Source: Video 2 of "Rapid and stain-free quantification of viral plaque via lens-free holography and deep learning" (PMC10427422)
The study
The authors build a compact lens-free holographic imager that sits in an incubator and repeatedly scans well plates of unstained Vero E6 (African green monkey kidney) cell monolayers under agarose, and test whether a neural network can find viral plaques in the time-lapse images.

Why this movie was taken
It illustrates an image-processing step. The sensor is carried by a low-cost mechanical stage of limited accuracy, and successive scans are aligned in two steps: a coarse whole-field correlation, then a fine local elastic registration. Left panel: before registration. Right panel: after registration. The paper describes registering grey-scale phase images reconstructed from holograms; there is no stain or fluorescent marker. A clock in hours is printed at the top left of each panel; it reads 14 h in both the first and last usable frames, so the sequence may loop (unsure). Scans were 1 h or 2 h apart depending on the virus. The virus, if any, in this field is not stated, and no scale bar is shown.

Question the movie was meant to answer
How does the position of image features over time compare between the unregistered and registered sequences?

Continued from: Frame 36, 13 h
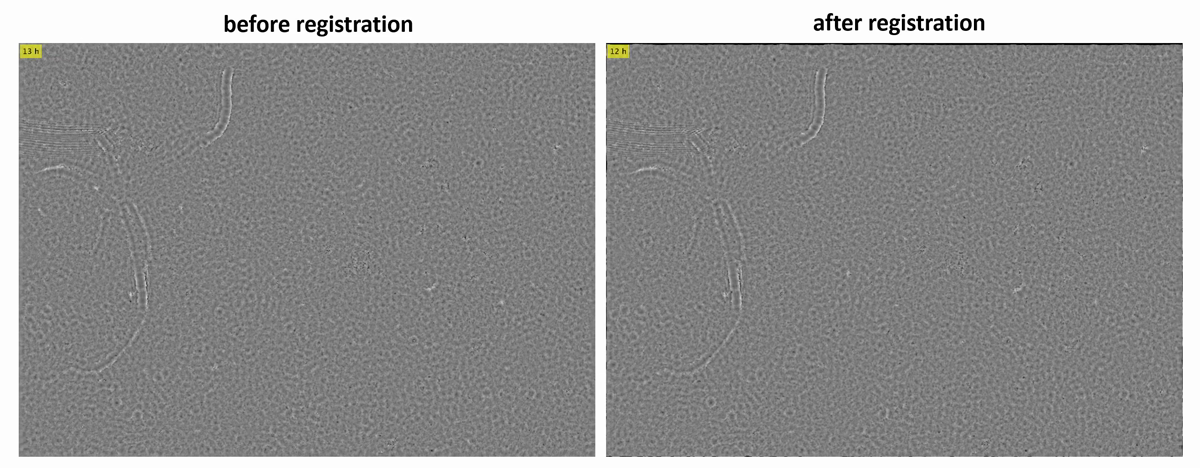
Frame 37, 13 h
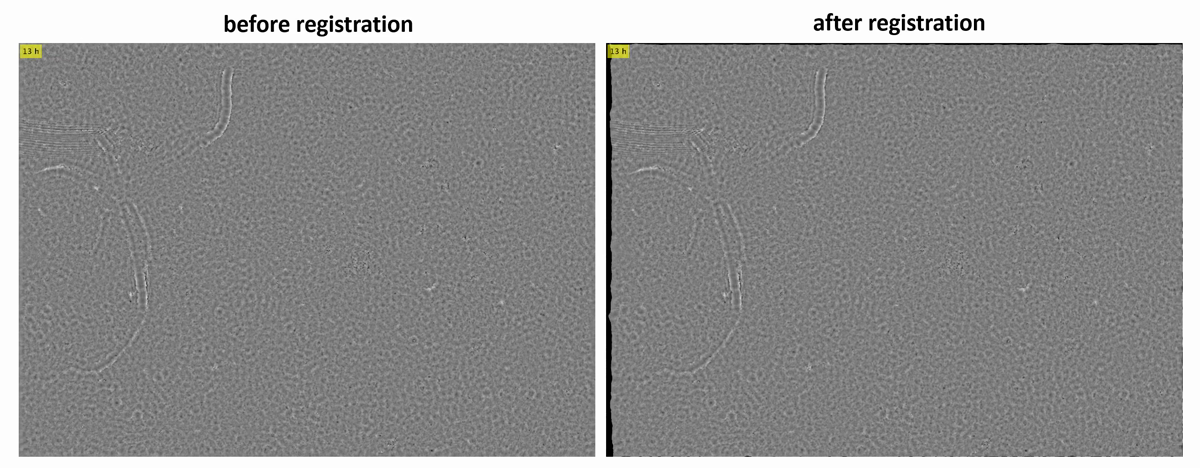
The registered 13 h scan confirms a small step of damage in an otherwise stable Vero sheet. The sharp, dark grains at the mid-field site spread a little among the fine mottling, and the irregular cluster beside the upper scratches is slightly larger and stronger. Each gain is only about twice the variation seen in ordinary sheet, but both occur at sites where lesions are seen at later clock times. If a virus is responsible, a few early neighbours are probably starting to fail while most infected cells still look attached.

Bright specks have appeared around the scratches and lower in the sheet since the registered 12 h scan, without sharp grain around them; loose cells or debris remain likelier than new foci. The speck below the mid-field site moves slightly while a more distant one stays put, which also suggests loose material.

The scratches and several ring-shaped spots hold position after registration, so such a small change can be assigned to the same patches of cells rather than to stage error. The new empty margin reflects realignment, and the unregistered panel still shows the same 13 h scan.

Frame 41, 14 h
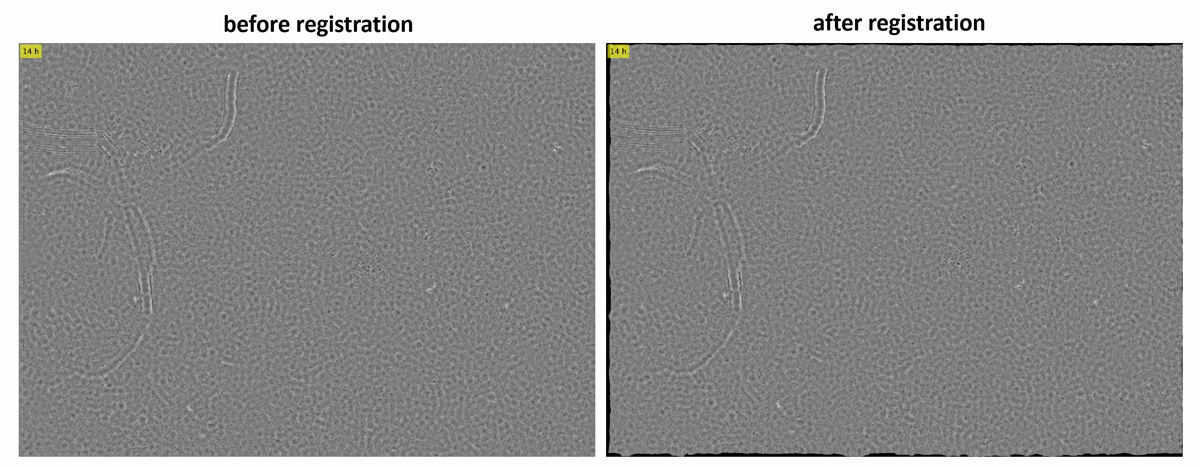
The Vero sheet shows more damage at both founder sites. By 14 h the sharp, dark grains in mid-field cover about half as much area again as at 13 h, and irregular grain between the short and hooked scratches is broader and easier to pick out. A few more cells are probably rounding up at each site. If a virus is responsible, these may be early neighbours of the first infected cells; the gain is small, but the same sites keep widening at the later times already seen, which makes it convincing.

This scan returns to the movie's first time point and shows the same two faint foci as the opening frame.

The bright speck below the mid-field site changes shape, and specks beside the scratches and low in the sheet vanish or appear without sharp grain, as loose cells or debris would. The scratches shift before registration but hold almost still afterwards, so the added grain belongs to the same patches of cells.

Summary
Vero cells form an attached sheet under agarose, and the unstained phase images probably register the cells' thickness and refractive index. The movie shows hourly scans from 11 to 24 h; it starts at 14 h, skips 15 and 16 h on its first pass, then loops back to 11 h. At 11 h the sheet is almost uniformly finely mottled. By 12 h a few sharp, dark grains mark a mid-field focus, and a fainter cluster lies among the upper scratches. Both gain slightly by 13 h and more clearly by 14 h. From then on both spread outward at a nearly steady pace, and they roughly double in area again between 20 and 24 h, while the sheet between them keeps its texture. At 24 h each spans just under a fifth of the field's width. Their grain is sharper, finer and about one and a half times as contrasted as the surrounding mottling.

Cells in these patches are probably rounding up, loosening or breaking apart. In plaque assays generally, the overlay confines virus mainly to nearby cells, so foci of death grow as infection repeats [PMC8310316]. Two locally expanding lesions fit that process, but infection is not stated here. Neither centre visibly clears to a smooth hole by 24 h.

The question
The movie answers this clearly. Before registration, the scratches and lesions shift together between scans, as stage error would cause; across all the scans the hooked scratch wanders over about 4% of the field's width, with its largest excursion at 22 h. After registration, the scratches stay within a small fraction of one per cent of the field's width at every hour from 11 to 24 h, while the empty margins change with the correction applied. This matters because the rim of each lesion advances by less than 1% of the field's width per hour, less than many stage jumps. The lesions still enlarge, and loose specks still move or vanish, so real changes in the well survive alignment. The panels are sometimes an hour apart (23 h against 22 h), so same-time comparisons are safest. The movie does not separate the coarse step from the elastic one.

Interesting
First, the radius of the mid-field focus grows almost linearly from 12 to 24 h, and the upper one does so from 17 to 24 h, without slowing late. Linear growth of plaque radius is known from influenza cultures and reproduced by a model of local virus spread [PMC8608315]. I am confident of the steady widening, moderately confident of viral spread. An uninfected control well and a fluorescent reporter virus would test this and show whether infection leads the altered rim.

Second, the contrast inside each focus rises early and then levels off, while growth continues at the rim, and sharp grain still fills both centres at 24 h. Dying cells may remain attached or be trapped under agarose, so phase imaging would detect damage before clearance. In virus plaques in Vero cells followed with DNA dyes, chromatin condensation spread first and membrane failure followed after a delay [PMC8310316], so the texture could mark an early stage. I am fairly sure of the lack of clearing, less sure of its cause. Viability dye, end-point crystal violet staining and longer imaging would distinguish dying cells from remnants.

Third, the upper focus arises among scratches, whereas the mid-field focus has none beside it. Scratches may alter cell attachment or susceptibility, but one focus could lie there by chance; my confidence is low. Deliberately scratched wells, with and without virus, would test this.

